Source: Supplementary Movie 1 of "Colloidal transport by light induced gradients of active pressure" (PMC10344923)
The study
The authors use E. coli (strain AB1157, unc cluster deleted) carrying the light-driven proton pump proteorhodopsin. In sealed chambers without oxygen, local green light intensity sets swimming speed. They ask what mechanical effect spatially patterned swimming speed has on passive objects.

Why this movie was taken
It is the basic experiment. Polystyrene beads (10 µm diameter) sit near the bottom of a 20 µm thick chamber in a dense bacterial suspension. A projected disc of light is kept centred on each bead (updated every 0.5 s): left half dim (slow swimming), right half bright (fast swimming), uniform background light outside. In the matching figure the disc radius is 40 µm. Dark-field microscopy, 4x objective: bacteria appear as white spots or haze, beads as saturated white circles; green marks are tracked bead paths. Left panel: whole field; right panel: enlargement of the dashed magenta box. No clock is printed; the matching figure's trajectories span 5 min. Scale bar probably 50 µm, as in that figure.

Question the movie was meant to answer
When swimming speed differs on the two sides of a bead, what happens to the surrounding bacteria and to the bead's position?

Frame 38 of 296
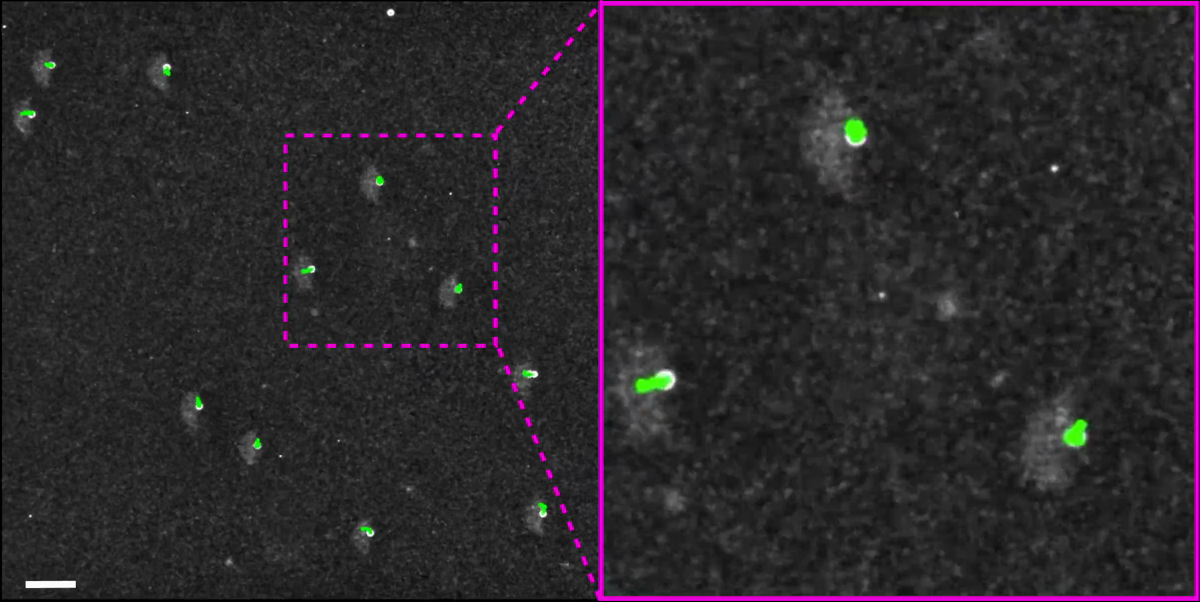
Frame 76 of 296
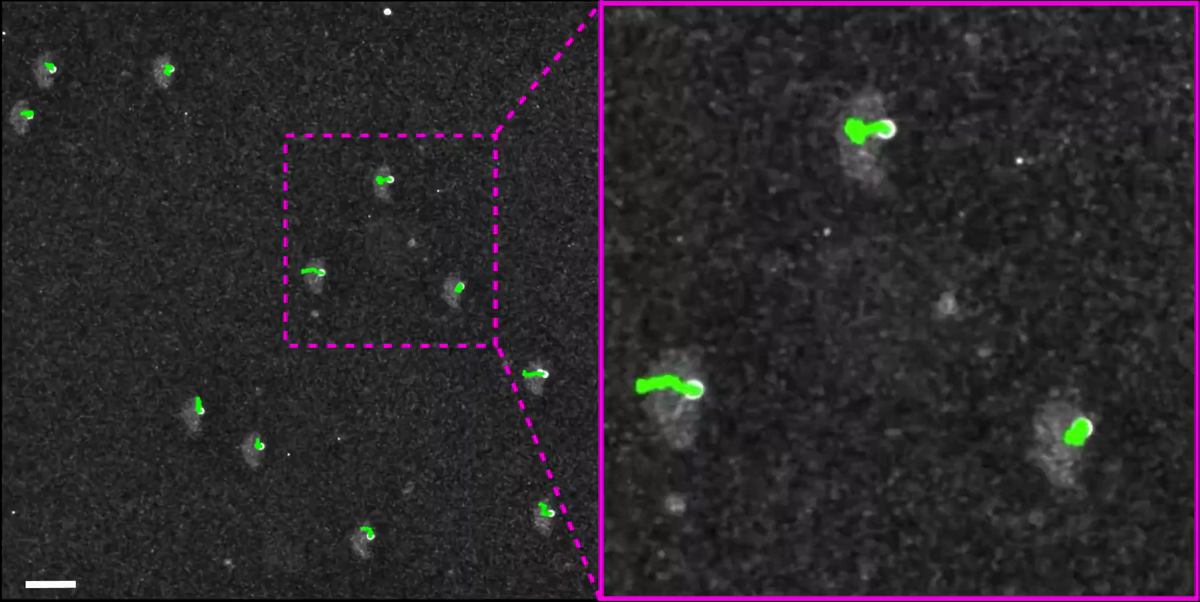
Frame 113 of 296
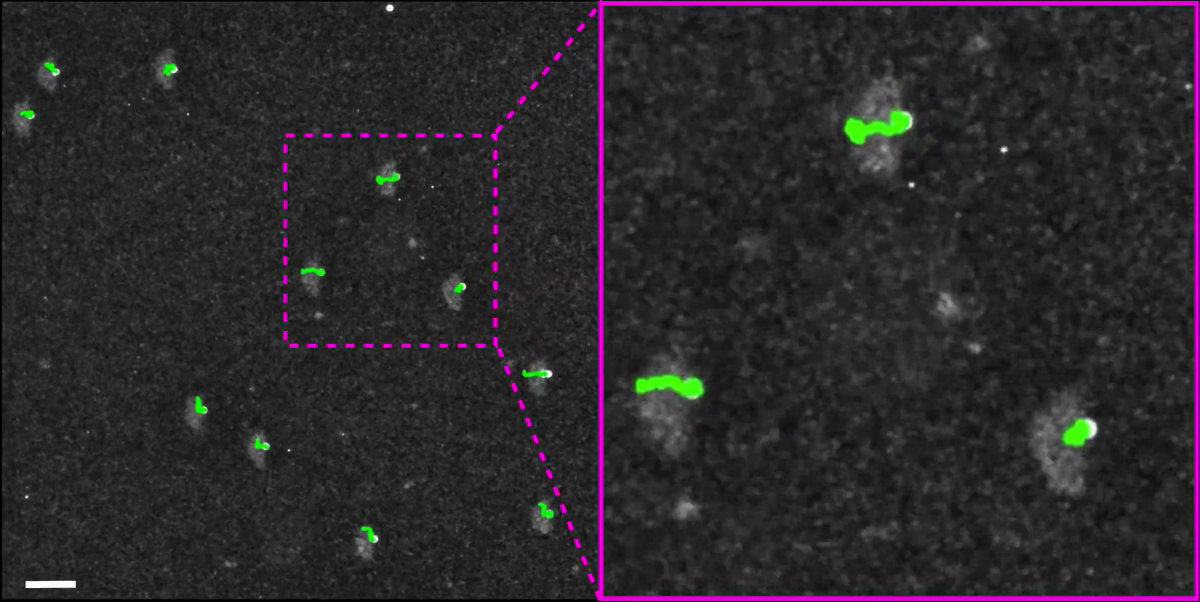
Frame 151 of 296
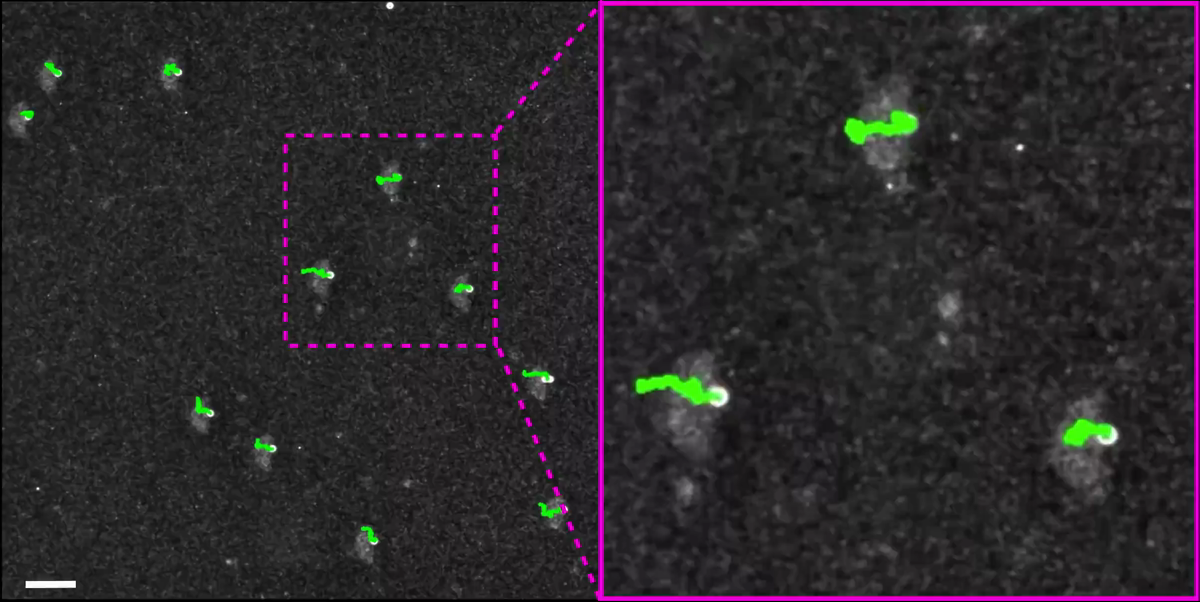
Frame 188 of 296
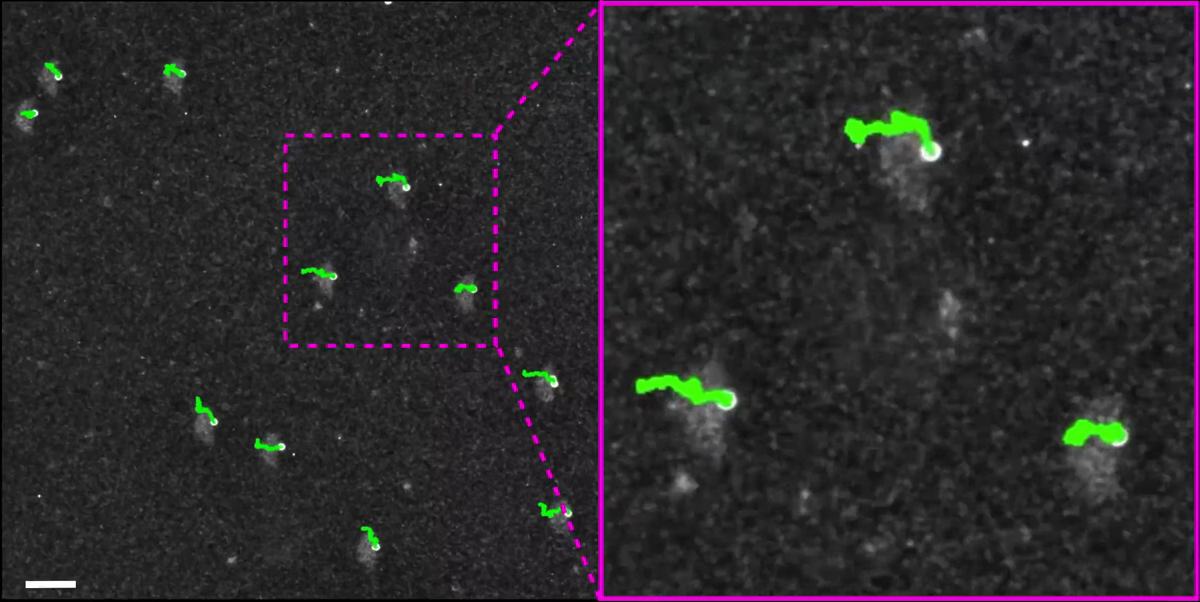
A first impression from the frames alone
Crowding more than compensates for weaker thrust. Seen: the beads move away from the crowd and toward the fast side, with all tracked objects displaced that way by the end. Established knowledge: for non-interacting swimmers whose density falls as inverse speed, number and speed tend to offset, so a strong one-way push is not obvious. The direction shows the crowded side wins in practice. Inference: cell-cell contacts, compression of the crowd by faster cells entering it, alignment at its edge, or fluid flow supply an extra term. The movie does not separate these.

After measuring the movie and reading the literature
Crowded slow bacteria push beads towards fast side
In one movie, all 11 beads held between slow, crowded bacteria and fast, sparse bacteria moved away from the crowd, which is the main result the source paper already reports, tests and explains.

Three tests needed for the mechanism cannot be run on this movie: varying cell density, swapping the halves, and measuring fluid flow. The paper reports the first two; nobody measured the third.

When a bead sits on a sharp boundary between slow and fast bacteria, which side pushes harder? In this one experimental movie the answer is clear. Within about 40 frames bacteria pile up in the dim left half, raising the haze from 8.5 to 25.6 grey levels and later to about 38, while the bright half stays at background. All 11 of 11 tracked objects end further right, by 34.3 px on average (SD 10.3). From the cited frame 38 the shift is 31.1 px, again 11 of 11. Other bright spots show no significant net motion (-2.5 px, CI -7.0 to +2.0), and the beads' steps are mutually uncorrelated. The observation is confirmed. Drift speed does not, however, follow crowd brightness closely once the crowd has formed.

The interpretation, that crowding more than makes up for weaker individual thrust, is supported, but by the paper and not by this movie alone. It is the paper's central claim: the dark side pushes harder because a layer of polarised cells compresses it. The proposed density test is already plotted: drift needs an OD above about 4 and nearly vanishes in simulations without cell-cell contact (Fig. 2c). Densities are compared with the ideal prediction (Fig. 4c). Swapping the halves reverses the drift, and a bead well inside either half shows almost none (Fig. 3c). The other three movies are simulations; Movie 2 repeats the drift.

One correction to the first reader: for non-interacting swimmers the usual argument is not a tie. With density as 1/v and pressure as density times v squared, the fast side should win. A tie needs contact time to fall as 1/v, which the authors offer as speculation. Referees raised fluid flow; the answer rests on argument and on fluid-free simulations.

One leftover: beads also drift downward along the boundary, 13.8 px, 11 of 11, or 10 of 11 after frame 38. Free spots do not, the crowd's edge is vertical within about one degree, and the simulated force along it is about zero. The dark half-disc is centred about 3 px below the bead, so misregistration or a tilted stage must be excluded before invoking handed swimming. The crowd radius also implies a scale bar nearer 100 than 50 um (inference).

Verdict: real and already reported, with the nearest paper being the source itself (PMC10344923); nothing of the submitted finding is new. Low interest.

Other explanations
1. Fluid flow from the bacteria (pusher flows, wall-mediated flow): about 10% as a major contributor. For: raised by the referees and not measured. Against: fluid-free simulations match drift against density (Fig. 2c), and the authors argue that contact dominates at short range. Not tested by me. 
2. Non-interacting thrust imbalance alone (swim pressure or alignment at the edge): about 3%. With steric cell-cell forces off, simulated drift is positive but tiny and proportional to density (Fig. 2c). 
3. Feedback artefact, with the crowd following pattern shifts more easily one way: about 2%. Raised by a referee; against it, a simulated fixed particle feels the same force (Supp. Fig. 9). 
4. Stage or bulk drift: excluded at the measured size by the free spots; the text also says drift reverses when the halves are swapped, which I could not check in any movie.

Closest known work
Nearest: PMC10344923 (source, opened): identical finding, with density, speed, position, size and steric-off tests. Nothing of the submitted finding is left as new. 
PMC6534614 (opened, selected passages): tests density ~1/speed in light-driven E. coli; same accumulation, no bead force in the passages read. 
PMC6092124 (opened, selected passages): light shaping of E. coli density, deviation from 1/v at high density, steric limits mentioned; no bead transport in the passages read. 
PMC9117307 (abstract opening only): optical feedback confinement of light-driven bacteria. 
PMC11116446 (abstract opening only): passive colloid in a bath of non-interacting run-and-tumble swimmers; not a two-speed interface as far as the abstract shows. 
PMC6488661 (abstract opening only): local stress in inhomogeneous active particles; theory.

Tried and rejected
Stage drift: rejected by 89 free-spot tracks. Tilted crowd edge as cause of downward drift: rejected by pooled edge fits of -0.3 to -0.9 degrees; an earlier per-bead fit was too noisy (slope SD 1.3) and is not used. Vertical crowd offset against downward step: r=-0.12, uninformative because the offset barely varies. Dependence of net motion on field position: r=0.62 (x motion against x position) and 0.56 (y motion against y position), n=11, not significant after allowing for four tests, so a weak position effect is not excluded. Automatic tracking in Movie 3 jumped by tens of pixels and is not used. First bead tracker lost two beads.

